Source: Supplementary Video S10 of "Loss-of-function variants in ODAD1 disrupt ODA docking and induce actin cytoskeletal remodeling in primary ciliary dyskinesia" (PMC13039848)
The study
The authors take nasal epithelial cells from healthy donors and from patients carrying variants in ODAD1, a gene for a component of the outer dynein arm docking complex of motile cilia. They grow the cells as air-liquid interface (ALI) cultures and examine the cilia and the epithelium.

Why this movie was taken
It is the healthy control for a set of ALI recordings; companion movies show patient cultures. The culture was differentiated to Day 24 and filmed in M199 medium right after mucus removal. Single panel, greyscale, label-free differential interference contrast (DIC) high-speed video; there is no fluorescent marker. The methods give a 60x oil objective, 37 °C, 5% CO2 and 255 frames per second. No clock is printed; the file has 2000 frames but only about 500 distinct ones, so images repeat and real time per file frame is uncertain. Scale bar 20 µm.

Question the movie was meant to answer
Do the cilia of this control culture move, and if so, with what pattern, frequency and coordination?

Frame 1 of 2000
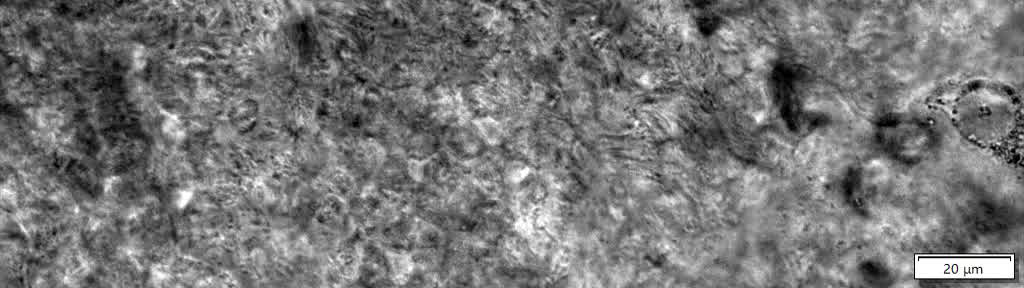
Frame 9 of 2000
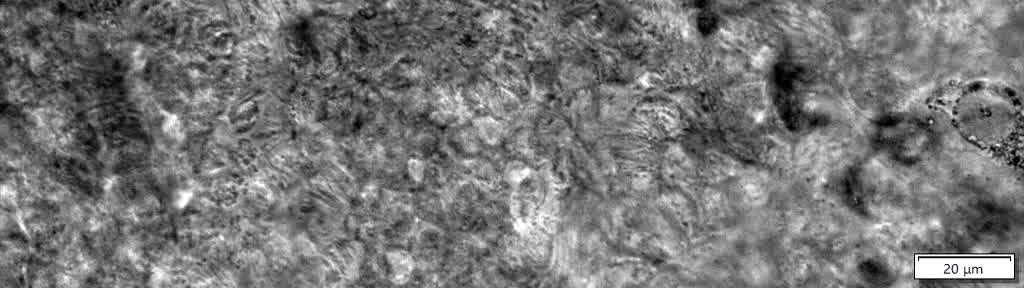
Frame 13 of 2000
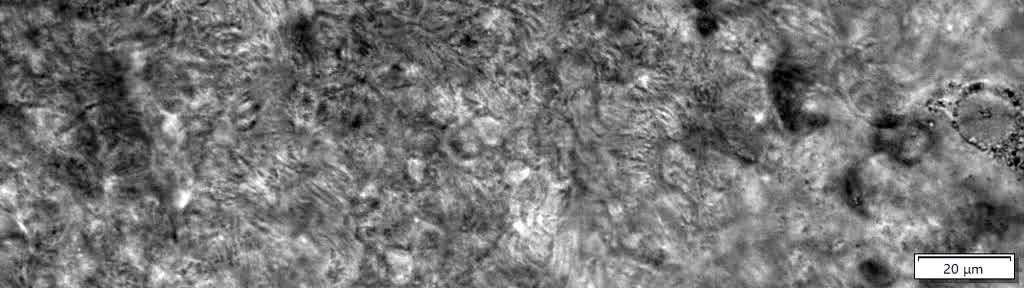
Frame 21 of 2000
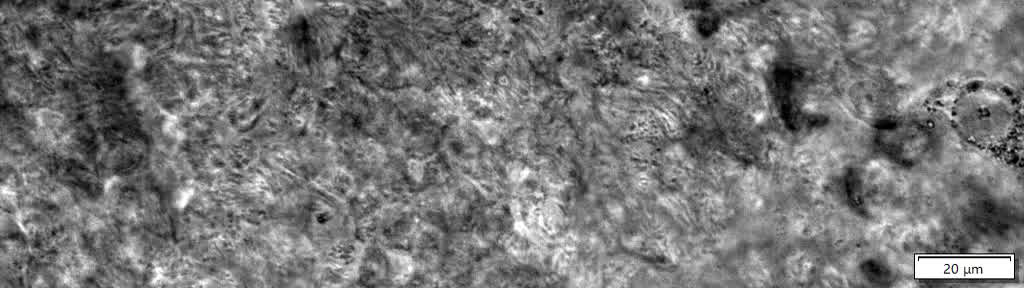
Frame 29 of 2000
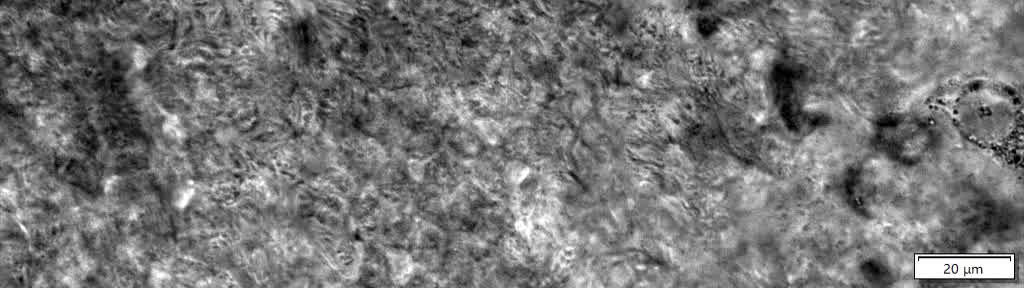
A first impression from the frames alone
The granule-rimmed body may be the nucleus of a large flat cell lying on the cilia, rather than a shed or dying round cell. The body has a smooth, clear oval interior roughly 10-13 µm across, a compact cluster of dots near its centre, and many granules around its edge that extend into a wider granular zone. This resembles a nucleus with nucleoli inside a spread cell with perinuclear granules. A flat cell or sheet resting on the ciliary tips would explain three things at once: the blurred cilia at this end, the rocking in beat rhythm, and the slow coherent slide. This is an inference from shape alone.

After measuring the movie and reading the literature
Loose, perhaps nucleated, cell rocked by beating cilia
At one edge of this healthy airway culture, a single see-through tapered body slides across the tissue and rocks at the rhythm of the cilia, which fits a loose cell touching them, although whether its clear oval is a nucleus was not tested.

Three decisive tests cannot be run: there is no DNA dye, no z-section, and the body is cut by the image border. Its nuclear identity, its height above the epithelium and its full size are therefore untested. It is also a single body in a single movie.

What is seen is clear. A clear oval about 12 µm across holds a cluster of about four dark dots and is ringed by granules, with a pointed granular tip to the left. In a stabilised movie, 10 of 13 spots in the oval and rim stay within a pixel, including both tracked central dots, while 0 of 7 tip spots do. The shape suits a tapered cell with a nucleus and perinuclear granules. Against this, the two measured dots match rim granules in size and contrast, so they may be granules over a vacuole rather than nucleoli. I lowered the nuclear reading to about 55%.

The body is not part of the epithelium. It moves up and left by 31 and 8 px, while 84 of 84 epithelial tiles move right and none moves up by more than 5 px. It rocks with 1.0-1.4 px rms against 0.2-0.3 px in two tissue marks, at 0.138-0.144 cycles per distinct frame; epithelial tile flow has a median of 0.134 and IQR 0.122-0.142. That is about 9 Hz if each image is shown four times in a 255 fps file, near the plotted control 7-8 Hz, or about 35 Hz if distinct images were taken at 255 per second. Drive by the cilia, through contact or fluid drag, is inferred.

The claim that one large flat sheet explains blur, rocking and slide fares worse, about 20%. Rocking is shared in 16 of 16 body tiles and 10 of 12 just to the left, weakens to 0.41 at the dark curl, and is at noise in 45 tiles below the body. Yet right-end material slides in 16 of 16 tiles by very different amounts, 6-34 px. A cell caught in soft material such as residual mucus, on a tilted sample, fits as well. One distant patch at the top edge also correlates weakly and is unexplained.

No such body was seen by eye in five patient movies covering four fields. My sliding test there is not a valid negative, because it missed the body in S10, and there is no second ALI control movie.

The paper does not mention the body in the text passages, Figs. 2, 3, 4, 6 and Fig. S4 examined. The nearest opened paper already advises avoiding fields with moving particulates or mucus debris. The finding is an ordinary loose object, probably a cell. Its practical use is as a warning about beat measurements at this end of the image.

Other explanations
1. Shed or dying cell with a large clear vacuole and marginal granules, about 25%. For: central dots match rim granules; loose position; clear lumen. Against: teardrop outline, no blebbing seen, dots fixed rather than free in a lumen. Viability is not testable here.
2. Mucus or debris raft with granules as the whole explanation, about 12%. For: mucus was removed immediately before filming; neighbouring material slides by 6-34 px, like a compliant layer. Against: organised oval, rim and dots. Mucus tethering a real cell remains possible.
3. Body within the epithelium, about 5%. Against: opposite drift to 84 of 84 tiles and 3-6 times the rocking of two tissue marks.
4. Optical or codec artefact, <2%. The body persists through the movie and moves opposite to tissue in the same frames; stage drift cannot do that.
Remaining about 1-3%: other.

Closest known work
Nearest: PMC7700393 (opened, keyword passages), a PCD/ALI high-speed video protocol that avoids fields with 'significant moving particulates or mucus debris'. Same: material moving over ALI cilia is a recognised nuisance. Left as new: only one possibly nucleated body whose rocking and slide are measured.
PMC5510807 (opened, keyword passages): microbeads carried near ciliated nasal edges. Same: loose objects moved by cilia. Differs: beads, no cell.
PMC12193728 (opened, keyword passages): top-view HSVM of nasal ALI, circular mucus transport, weekly washing. No flat cells in the passages read.
PMC5683904 (search abstract only): squamous metaplasia markers in airway ALI cultures, so squamous-type cells are plausible; not live cells on cilia.

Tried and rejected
One rigid sheet over the whole right end: rejected. Body embedded in the epithelium: rejected. Dots free in a vacuole: rejected for 2 of 2 dots, but fixed granules over a vacuole are not. Dots as distinct nucleoli by size and contrast: not supported. Companion-movie sliding test: failed its positive control on S10, so discarded as a negative. Residual beat inside the oval: too near background to prove cilia beneath. A top-edge dark patch at x 640-720 shows r median 0.30, range 0.28-0.54, partly above the null maximum of 0.39, although far from the body; unexplained. First flow computation ran out of memory and was redone. In 8 searches no paper on squamous or shed cells rocking on cilia was found.

